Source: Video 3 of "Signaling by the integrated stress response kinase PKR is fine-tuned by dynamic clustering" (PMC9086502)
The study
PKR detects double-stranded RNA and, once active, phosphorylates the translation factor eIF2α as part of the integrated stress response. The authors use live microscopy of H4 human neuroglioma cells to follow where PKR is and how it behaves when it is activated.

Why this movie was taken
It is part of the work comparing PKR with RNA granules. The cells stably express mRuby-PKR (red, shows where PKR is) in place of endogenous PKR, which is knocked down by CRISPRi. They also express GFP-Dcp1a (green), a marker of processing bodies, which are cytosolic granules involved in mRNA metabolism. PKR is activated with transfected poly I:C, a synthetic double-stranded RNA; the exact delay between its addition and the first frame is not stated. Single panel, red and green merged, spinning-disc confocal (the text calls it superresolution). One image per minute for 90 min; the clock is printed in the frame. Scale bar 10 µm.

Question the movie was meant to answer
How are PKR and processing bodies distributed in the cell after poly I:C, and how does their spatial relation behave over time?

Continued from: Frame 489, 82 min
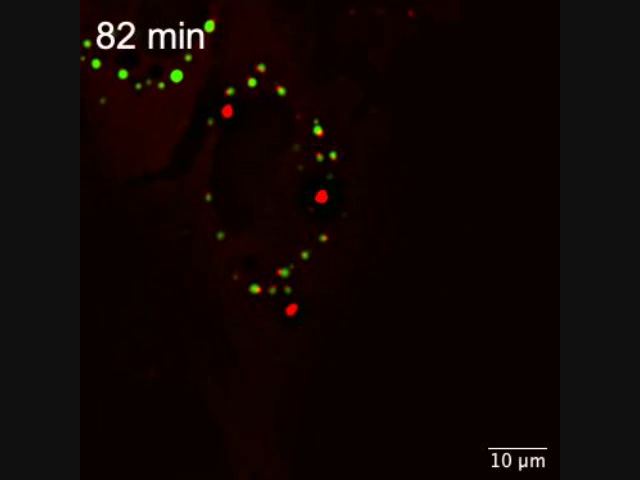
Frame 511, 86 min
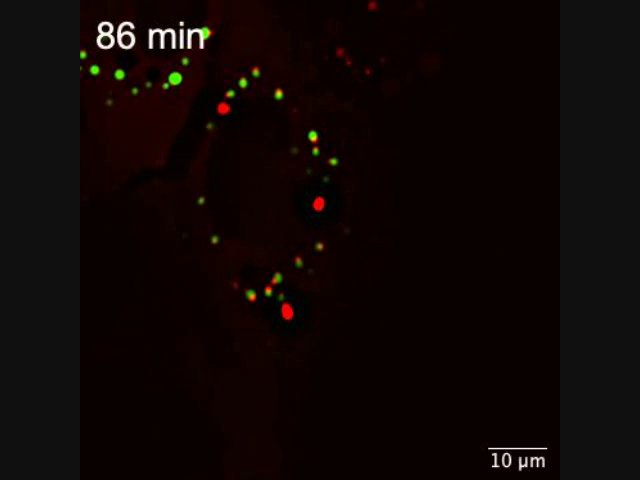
PKR now reaches the processing bodies around the third large assembly, which persists and grows into a fuller oval about 2.6 µm long, so a brief focus shift is less likely to explain it. One small granule just above the assembly goes from mixed signal at 82 min to a clear mRuby-PKR-rich upper side by 84–86 min. A granule farther up the nuclear margin also gains a PKR-rich edge. As after the earlier assemblies, a large assembly is followed within minutes by nearby two-sided granules, fitting local release of poly I:C or small PKR clusters, though rotation could reveal existing caps.

Beside the upper nucleus, two capped granules stay about 5 µm apart until 85 min, then lie under 3 µm apart at 86 min with their PKR sides facing, yet stay separate.

The neighbouring cell may be starting to respond. From about 83 min a small PKR-rich spot without Dcp1a sits against a large processing body at its margin, shifting around that body by 86 min, while its diffuse PKR and its other bodies look unchanged. The cells lie close here, so the spot's owner is not certain. Several other PKR-rich puncta without Dcp1a appear from 82–83 min among faint, bleb-like outlines beyond the upper nucleus; they could be small clusters in thin cytoplasm of this or another cell, or extracellular material.

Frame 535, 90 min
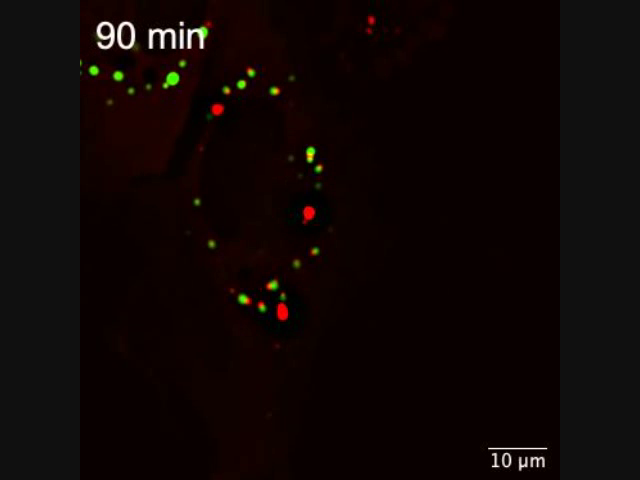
Two processing bodies beside the upper nucleus now meet through their PKR sides. These are the granules whose PKR sides already faced each other; they close from about 2.8 to 1.7 µm, touch by 88–89 min and at 90 min form a short chain with mRuby-PKR between two Dcp1a-rich ends. PKR clusters may therefore bridge granules, though such brief contact could be only a collision.

The first large assembly becomes angular, then notched. A faint PKR spot beside its lower edge at 87 min is a small attached knob by 88–90 min, so a cluster is more likely joining than leaving; the lack of quick rounding supports a stiff network. Near the second assembly, a dim processing body closes to about 2 µm without visibly gaining PKR.

The PKR spot at the neighbour's margin separates from its processing body by 87–89 min and lies close to it again at 90 min, so it is a distinct cluster and any docking is loose. Most outer puncta fade, while a bright one remains with a smaller one beside it; their identity stays open. As the movie ends, the central cell's PKR is both in separate large assemblies and docked, largely unmixed, on processing bodies. The neighbour's stays mostly dispersed, perhaps because its cytosol has so far received little accessible poly I:C.

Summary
PKR is a soluble kinase that loads onto double-stranded RNA, where, from other work, it dimerises and activates. For the first 24 min mRuby-PKR stays diffuse in the central cell, while Dcp1a-marked processing bodies jostle and, in both cells, probably sometimes fuse and round up. Between 24 and 25 min, a large Dcp1a-free PKR assembly appears at the nuclear margin. Nearby processing bodies gain PKR at once, and by 27–29 min those at the lower nuclear end carry about half as much again. From about 28 min, PKR and Dcp1a resolve into separate sides of the same granules. These pairs stay docked while reorienting, and become clear at the lower nuclear end between 43 and 54 min. Further large assemblies appear at about 60 and 80 min, with some neighbouring granules becoming two-sided within minutes. Diffuse perinuclear PKR falls by roughly a third after 24 min but not in the neighbour, fitting depletion. The neighbour's PKR stays largely dispersed, apart from one small PKR spot at its margin from about 83 min. Probably each large assembly marks an exposure of dense poly I:C, but neither poly I:C nor kinase activity is visible here. Elsewhere, labelled poly I:C does sit in PKR foci and PKR gathers on it as it enters the cell (PMC9388085).

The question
The movie answers the spatial question clearly for one cell. After its response begins, PKR occupies two kinds of site: large assemblies without evident Dcp1a, and smaller domains touching processing bodies. The relation changes from mixing to docking. On the clearest granule the two signals coincide at 25–27 min and lie about 0.3 µm apart by 33–36 min; caps then turn, spread to more granules and persist to 90 min. Changing and opposite cap orientations exclude a simple channel offset. Two routes to a cap are supported: demixing in place after initial overlap, and docking of preformed clusters at 39–46 and 80–82 min. In other fixed cells, PKR foci did not colocalise with processing bodies but were occasionally adjacent to them (PMC9388085). The movie cannot show whether docking affects signalling or mRNA decay.

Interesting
First, large assemblies appear within one minute, one site at a time, and one cell responds long before its neighbour. A companion movie also shows cells starting at different times. This could reflect successive endosome ruptures; with lipid nanoparticles, RNA can escape suddenly from single damaged endosomes (PMC12217163). Confidence is moderate, since focus shifts could contribute; labelled poly I:C, a galectin damage reporter and z-stacks would test it.

Second, the two condensates seem to differ physically. Processing bodies fuse and round within minutes, whereas the first large assembly stretches, becomes angular and notched. PKR on poly I:C may form a stiffer network; elsewhere, most PKR in such foci is relatively stably held, although the foci can fuse and split (PMC9388085). Confidence is moderate; FRAP on both, with PKR mutants unable to bind RNA or dimerise, would test it.

Third, the soluble PKR pool dims as assemblies accumulate, so clustering may limit the kinase available to meet eIF2α. Confidence is moderate to good for depletion, since the fall starts with the first assembly and spares the neighbour, but low for the consequence: a companion movie shows that PKR with a T446A mutation in its activation loop also clusters, so clusters alone do not report activity. Volumetric intensity measurements would test the first, and a live stress-response reporter alongside PKR clustering mutants the second.

